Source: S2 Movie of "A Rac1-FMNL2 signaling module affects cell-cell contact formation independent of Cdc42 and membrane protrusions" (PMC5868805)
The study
The authors use CRISPR knockout of the actin assembly factor FMNL2 in human breast epithelial MCF10A cells, together with light-controlled Rac1, to test what FMNL2 does at cell edges and between neighbouring cells.

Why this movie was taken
It tests a truncated FMNL2. Live FMNL2-/- cells stably express FMNL2-NT-GFP (amino acids 1-484: the N-terminal part with the GTPase-binding and membrane-targeting regions, without the catalytic actin-assembly part) and mCherry-PA-Rac1, a photoactivatable Rac1. The caption's first sentence says FMNL2-GFP, but the frame label and the rest of the caption say FMNL2-NT-GFP. Left panel: FMNL2-NT-GFP (green). Right panel: mCherry-PA-Rac1 in inverted grey (darker means more signal). The 488 nm laser that excites GFP also activates PA-Rac1. Confocal time-lapse, 63x oil objective; printed clock 0 to 990 s, 100 frames, about 10 s apart. No scale bar.

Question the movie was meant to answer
Where is the FMNL2 N-terminal fragment over time during Rac1 photoactivation, and how do the edges of neighbouring knockout cells expressing it behave?

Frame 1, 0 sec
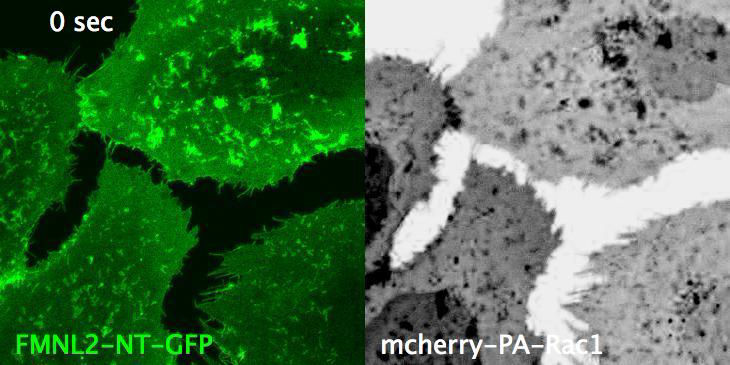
Four MCF10A epithelial cells lacking their own FMNL2 face each other across narrow cell-free gaps, and Rac1 is about to be switched on in them. Rac1 normally drives edges outward by recruiting WAVE and Arp2/3 to build branched actin. FMNL2, a formin tethered to the membrane by its N-terminus and opened by Rho-family GTPases, adds and elongates filaments at protrusions and junctions. A slightly shorter N-terminal piece reaches the plasma membrane through its lipid tail and basic patches, and in solution binds Cdc42 but not detectably Rac1 (PMC4432619). The fragment here keeps that targeting half but cannot assemble actin, so it tests whether FMNL2 can reach its sites without its catalytic part, and how edges behave without that activity. In PA-Rac1, a LOV domain masks the effector-binding face until blue light releases it; because imaging GFP supplies that light, activation starts with this scan.

The cells still look barely activated: their borders are ragged with fine, filopodia-like spikes or retraction fibres, and no broad lamellipodia fill the gaps. The left cell touches the upper cell, and also the lower cell farther down. FMNL2-NT and PA-Rac1 are both dense at these two contacts, so overlapping membrane may explain part of each signal. The fragment also lies along the cell surface and in short strands and clumps, probably membrane folds or endosomes. PA-Rac1 is otherwise diffuse through cytoplasm and nuclei, with scattered puncta; expression of both proteins varies between cells.

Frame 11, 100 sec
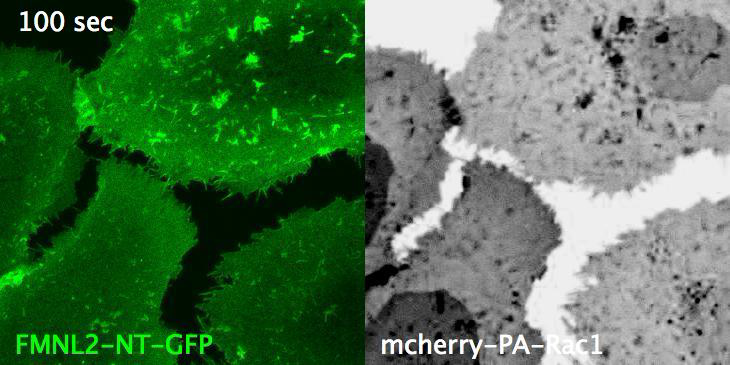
The cells now respond to light: their edges advance into the gaps, as expected if released PA-Rac1 drives Arp2/3 actin assembly without full-length FMNL2. The gap between the left and lower cells narrows progressively, mainly as the left cell advances, and the slit between the upper and lower cells also shrinks. The left cell's upper free margin raises a dense rim at about 40 to 70 s, probably a ruffle, then flattens by 90 to 100 s into a thin sheet that spreads outward. The lower-right cell fills in between its long fibres, leaving shorter spikes. Advancing margins stay jagged, and the wider gap remains open.

FMNL2-NT stays strong at existing contacts but forms no clear continuous band along the advancing edges; its signal falls off toward the free margin, as it would on a thin sheet. Its small strands thin out in the three less bright cells and its clumps shrink in the upper cell, while PA-Rac1 puncta fade in the lower cell; perhaps surface folds are flattening as the cells spread, though structures leaving focus could look similar.

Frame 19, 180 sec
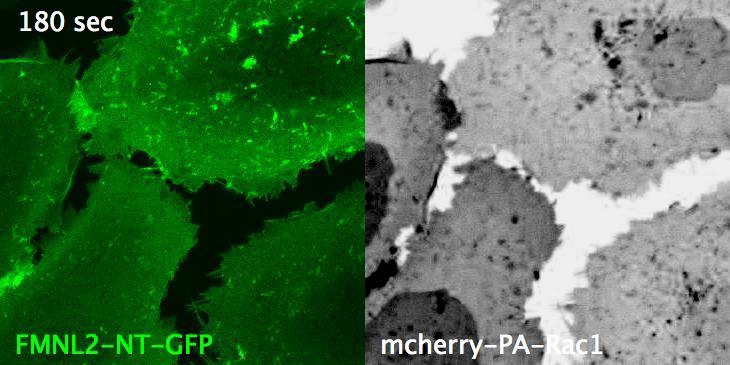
The cells now go from approaching each other to touching. The gap between the left and lower cells pinches shut partway along, and the upper cell meets the lower cell's tip, breaking the slit between them into pockets. The left-upper contact also extends downward, leaving a small hole between the cells.

The left cell's edge changes mode. A smooth, dense rim forms on its upper free margin by about 130 s and on its margin facing the lower cell from about 140 s. That second margin then draws back slightly, reopening the gap above the new touch point. PA-Rac1 outlines both rims and FMNL2-NT marks them more faintly, so these are probably ruffles, protrusions folding up or back where they fail to stay attached; doubled membrane alone could explain both signals.

FMNL2-NT persists at the old contacts but is not clearly enriched at the new ones, which may be too young or only overlaps. Strands keep thinning in the upper cell, and the widest gap stays open.

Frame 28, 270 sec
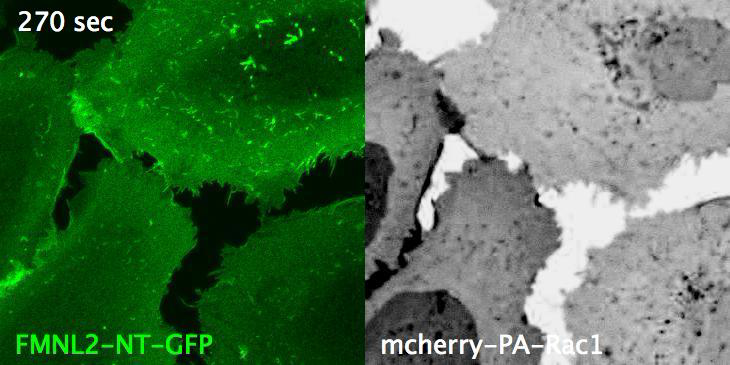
The cells now bring more of their edges into contact, while edges still facing a gap fold or pull back. The upper and lower-right cells' spikes meet at about 210 to 220 s, dividing the widest gap in two. The left and upper cells close the small hole below their contact by about 210 s and zip together above it, where the left cell's free margin has replaced its dense rim with a flat protrusion. The left and lower cells seal their lowest pocket.

The pocket above persists and widens at its top. By 260 s the upper cell's margin there has become straight and dense, like the left cell's persistent rim, which suggests tension or folding; shorter rims also form on the lower and lower-right cells. Protrusion thus continues, but probably fails to hold along these stretches.

FMNL2-NT faintly marks the pocket rims and stays strongest at old contacts, without clear enrichment at the newest. Both signals along the rims could still reflect stacked membrane rather than recruitment.

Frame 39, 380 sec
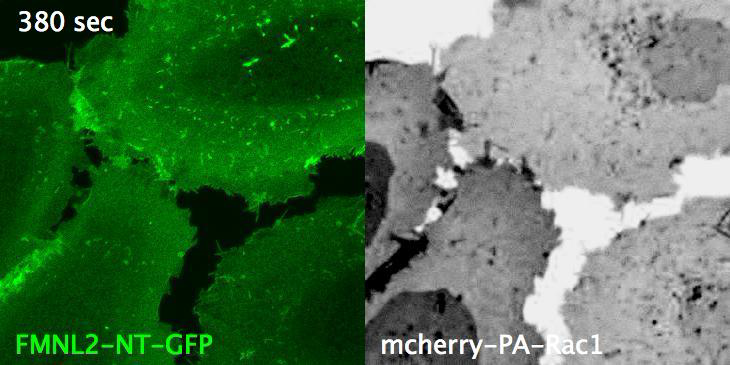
The stalled edges around the left-lower pocket restart, so their earlier failure to hold was temporary. The upper cell's straight margin gives way to fine spikes by about 320 to 340 s. The left cell's dense rim, present for roughly 200 s, then disperses by 360 s as a flat, jagged protrusion replaces it. By 380 s this has crossed most of the pocket, leaving a chain of small holes. Such a quick switch suggests that folded membrane was released into renewed Rac1-driven spreading, and argues against a stable contractile cable. The lower cell does the reverse, forming a dense rim from about 340 s, while the left cell's upper free margin also thickens again.

The left-lower contact lengthens and broadens, with FMNL2-NT and PA-Rac1 both strong along it, consistent with growing overlap. Short PA-Rac1-dense spikes appear at the lower-upper contact, probably interdigitating fingers. The upper and lower-right cells' link fails: it thins to a few crossed spikes from about 330 s, and these let go by 370 to 380 s, leaving a narrow slit. The wide channel beside the lower cell stays open.

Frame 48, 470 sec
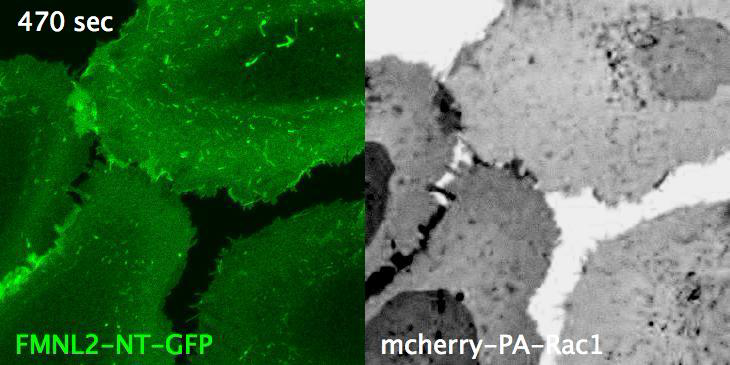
The cells now consolidate their left-hand contacts while the upper and lower-right cells stay apart. The left and lower cells seal the lowest pocket by about 420 to 440 s, and a PA-Rac1-dense strand bridges the slit above it. Their older, broad overlap meanwhile becomes a longer, narrower, scalloped band. FMNL2-NT narrows with PA-Rac1, so stacked membrane probably accounts for much of both signals; the cells may be reducing overlap as they form a junction, but no junction marker shows this. PA-Rac1-dense spikes at the lower-upper contact shorten too.

Across the widest gap, the slit left by the parted spikes becomes a continuous channel, so spike contact there was not durable. The upper cell's margin draws back at the old link, while farther along the channel both cells edge forward again. The upper cell's free margin beside the left cell also retreats, becoming rimmed, while the left cell's rim disperses. The upper cell's FMNL2-NT now sits in many short strands, with few of the large clumps seen at the start. In the lower cell, which had become nearly clear, small FMNL2-NT puncta return. New endosomes or renewed surface folding could explain these, though focus could contribute.

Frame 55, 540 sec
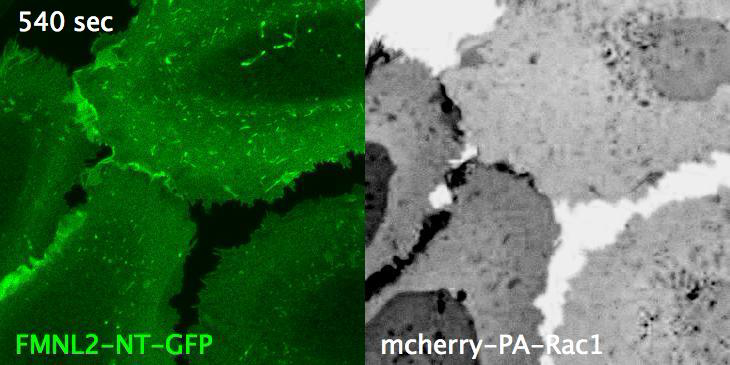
The cells re-form their three-way meeting point in steps, showing that a thin bridge does not secure a contact but a broader advance can close a gap. The strand across the left-lower slit lets go by about 490 to 500 s and recoils into a hook on the lower cell, while the pocket there rounds up. From about 520 s, the two cells meet higher up across a PA-Rac1-dense patch that grows, leaving one hole below it and a small one beside the upper cell.

The lower-upper contact turns from separate spikes into a nearly continuous line of both proteins, so FMNL2-NT now marks this younger contact clearly; overlap could still contribute. The left-upper overlap narrows, whereas the top of the left-lower band broadens again, so its earlier narrowing was not steady consolidation.

Free margins remain active: the left cell raises dense folds, probably ruffles, the upper cell pushes out a flap, and the lower-right cell advances with a jagged edge, narrowing the still-open channel.

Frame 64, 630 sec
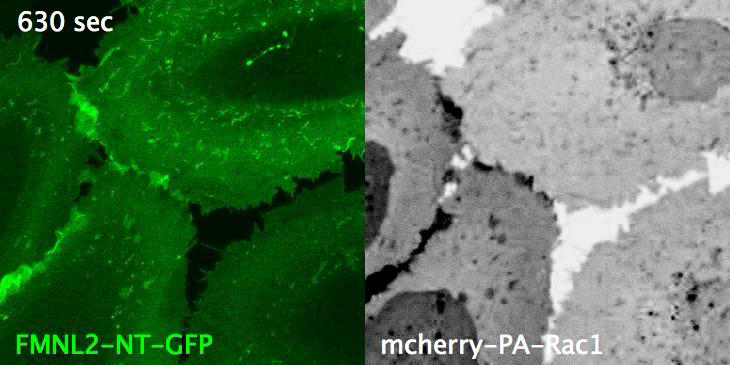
The cells now renew their advance: edges that had folded flatten, and the widest gap shrinks again. Between the upper and lower-right cells, both jagged margins move forward, leaving a narrow channel whose facing spikes almost meet by 630 s. The lower and lower-right cells also draw together farther down, with fine spikes spanning the gap. The left cell's folds disperse as a flat protrusion spreads from its upper free margin, again suggesting that folded membrane is released into Rac1-driven spreading.

The three-way meeting point holds but is not sealed. The lower cell's dense rim clears by about 600 s and the patch joining it to the left cell shrinks to a small bridge; the hole below narrows, while fine strands cross the one above.

The lower-upper line breaks into short dashes in both channels, so the lower cell's folded rim probably supplied part of the continuous FMNL2-NT signal I noted at 540 s. FMNL2-NT stays strongest at the older left-hand contacts, although the left-lower band thins again.

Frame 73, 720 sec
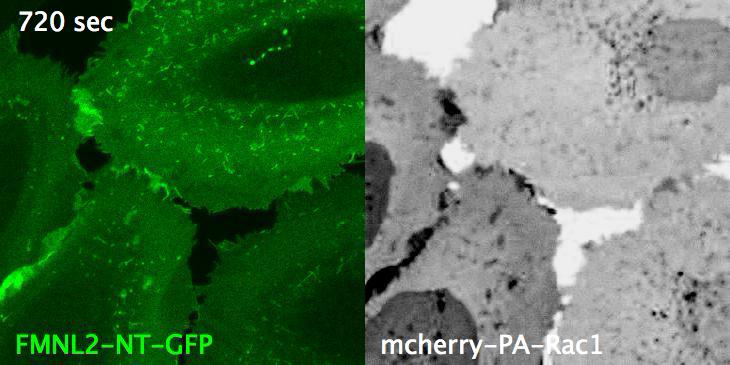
The upper and lower-right cells now turn their facing fronts into a long contact. Their margins meet at about 660 to 680 s, then the seam spreads both ways, shrinking the open channel to a T-shaped pocket and a small gap at its far end. This meeting involves much of both fronts, unlike the isolated spikes that parted earlier, so it may hold better. The lower and lower-right cells also zip upward, leaving small holes between bridging spikes. These knockout cells can therefore close gaps under Rac1 drive.

The left-hand junction does the opposite. At the three-way point the crossing strands disappear and the upper opening grows into one rounded hole by about 700 s, while the hole below breaks up and shrinks. The left-lower overlap thins and frays at its upper end, and the left-upper contact opens slightly at its top.

FMNL2-NT shows no continuous band on the new seam, but from about 700 s small patches there brighten in both channels. PA-Rac1 in them is close to the sum of the two cells' signals, and FMNL2-NT is no higher than that sum, which favours stacked membrane over specific recruitment. In the lower cell, bright spots of both proteins become larger and elongated, possibly endosomes or dorsal folds.

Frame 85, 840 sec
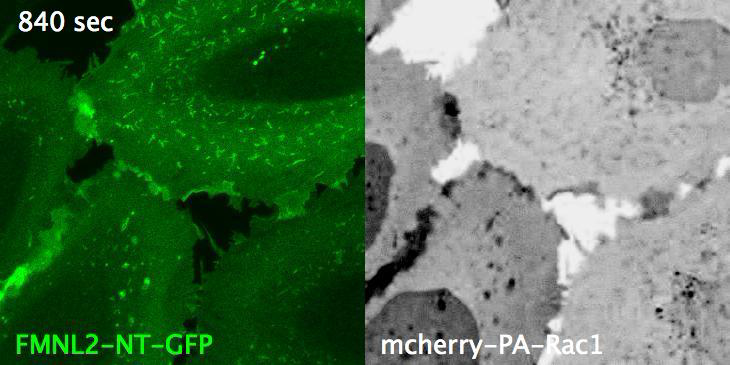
The cells now keep their newest contacts only in part, advancing at one stretch while pulling back at the next. The upper and lower-right cells hold the middle of their seam, where the patches of FMNL2-NT and PA-Rac1 spread along it by about 740 to 760 s and gather into one broad, compact patch by 790 to 800 s, probably because one flat protrusion slides over the other. Toward the seam's far end small gaps reopen by 820 to 840 s, so the broad meeting did not seal fully.

Around the pocket, the upper cell's margin becomes straight and rimmed by 780 s, then crumples into a fold, while a thin strand crosses the pocket by 840 s. The lower and lower-right cells keep closing theirs: the holes nearest the pocket fill by about 780 s and stay shut, though a narrow cleft remains around a fine spike and a gap persists farther down.

On the left, the small hole below the three-way point seals by about 780 s, but the larger one stretches and persists. The left-lower overlap broadens again. FMNL2-NT strands become somewhat more numerous across the upper cell, perhaps as its surface folds. The fragment still brightens alongside PA-Rac1, so specific recruitment remains unproven.

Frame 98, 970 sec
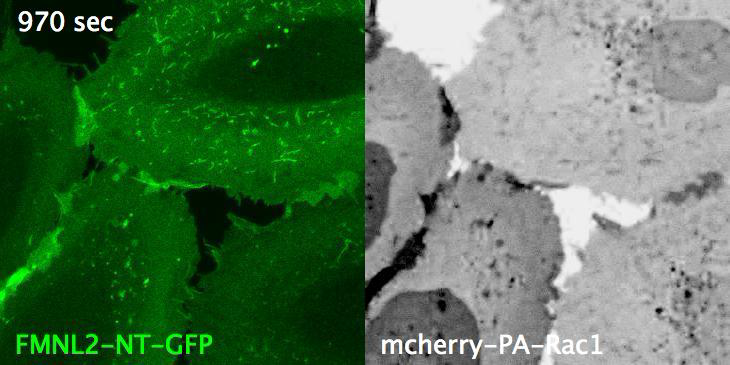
The upper and lower-right cells now swap the secure and weak parts of their seam. Its far-end gaps reseal by about 880 to 940 s, and a jagged overlap marked by both proteins spreads there. The compact patch nearer the pocket instead breaks into pieces by 880 to 900 s, and the seam unzips on that side: a hole opens by about 920 to 930 s and joins the pocket by 970 s, leaving dense folds on the lower-right cell. Dense overlap therefore did not make that stretch secure, and broad contact lasted better than the spike contacts, but only in part.

The large left-hand hole shrinks to a slit as the left and lower cells meet again below it, while their overlap narrows.

The upper cell's margin straightens by 900 to 930 s into a thin rim that reaches onto the lower cell, then shortens. FMNL2-NT marks it brightly and PA-Rac1 more weakly, as a membrane-targeted fragment in a fold of this low-PA-Rac1 cell would. FMNL2-NT also marks the resealed overlap, again alongside PA-Rac1. The cells can thus protrude and meet without FMNL2's catalytic half, yet their edges keep remodelling to the end; without a matched control here, this movie cannot attribute that instability to its loss.

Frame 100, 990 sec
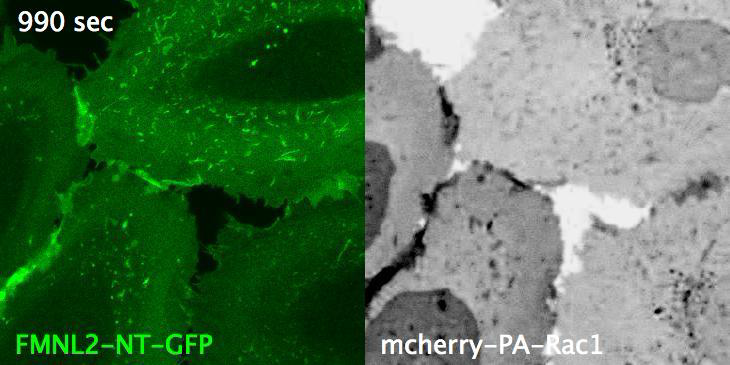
The cells are still trading contact for retraction as the movie ends, with no sign of settling after 990 s of Rac1 activation. The left and lower cells thin their overlap again: a small hole opens within it by 980 s and is mostly closed by 990 s, while a narrow PA-Rac1-dense rim now runs up the lower cell's edge toward the three-way point. The slit there shrinks to small openings but is not sealed.

Beside the pocket, the lower-right cell's dense folds fade in both channels, probably flattening back into its margin, yet the pocket stays open. The seam overlap between the upper and lower-right cells holds, with PA-Rac1 slightly stronger and FMNL2-NT unchanged, so the resealed stretch is not giving way as the pocket side did.

FMNL2-NT still marks the left-hand contacts, the seam and the fold at the lower-upper contact, while free margins lack a continuous band. The fragment therefore reaches contact sites without its catalytic half, but overlapping or folded membrane could account for much of this brightness.

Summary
Blue light uncages PA-Rac1, which normally drives Arp2/3-branched actin and pushes cell edges outward. FMNL2-NT keeps FMNL2's targeting half but cannot assemble actin. At 0 s four knockout cells faced each other across gaps, with two existing contacts on the left. By 100 s their edges were advancing, and by 180 s the left, upper and lower cells were forming new contacts. The left cell's pocket-facing margin held a dense rim from about 140 to 150 s, then returned to flat protrusion by 360 s. The upper and lower-right cells touched through spikes at 210 to 220 s, parted by 370 to 380 s, then met along a broad front from 660 to 680 s. That seam spread and overlapped, but unzipped beside the pocket by 920 to 970 s while its far end resealed. The three-way meeting point repeatedly opened and closed. At 990 s most gap area had closed, but a pocket and small openings remained, and edges were still remodelling.

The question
The movie answers this partly. FMNL2-NT lies along cell surfaces and in small strands, and is strongest at older cell contacts throughout. It forms no continuous band along advancing edges. Newer contacts gain it unevenly: the lower-upper line is marked at 540 s, and the seam in patches from about 700 s. PA-Rac1 brightens at the same places. On the seam PA-Rac1 roughly equals the sum of the two cells' signals and FMNL2-NT does not exceed that sum, so overlapping membrane is enough to explain it there. The oldest contacts become brighter than such a sum, through more stacked membrane or some recruitment.

The companion movie of full-length FMNL2-GFP under the same Rac1 activation looks different: that protein lines free edges, most of the gap closes by about 115 s, and contacts narrow to bright lines by 355 to 410 s. Here, knockout cells expressing the fragment protrude and meet, but hold contacts inconsistently to 990 s. This fits a need for the catalytic half in settling contacts, though it compares single fields with different cells and expression. Without a membrane or junction marker and replicate fields, neither specific recruitment nor the cause of instability is established.

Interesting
1. Dense rims form where edges stall or withdraw, then give way to flat protrusions (left cell, 140 to 360 s, and briefly on its upper margin at 40 to 100 s). Rims may store membrane for later spreading. The switch is clear; storage is moderately likely. Test it with a membrane dye, F-actin and myosin markers, and z-stacks.

2. FMNL2-NT clumps and strands thin in all four cells by about 270 s. The lower cell then regains spots of both proteins, as small puncta from about 420 s that enlarge by 720 s; the upper cell's short strands become only slightly more numerous late. Rac1 may first flatten surface folds and later drive uptake into endosomes or macropinosomes, or form new folds. The lower cell's loss and return is clear, though focus could contribute; its cause is uncertain. Test it with endosome and membrane markers, z-stacks, and a light-insensitive Rac1 control.

3. The spike link between the upper and lower-right cells parted, whereas their broad contact lasted in part. Within that contact, the stretch with the compact overlap patch opened while the jagged far end held, so overlap alone does not make adhesion. Contact width may help adhesion take hold, but this is a tentative comparison from one cell pair. Test it by imaging E-cadherin and scoring contact lifetime against initial width in many pairs, with and without full-length FMNL2.

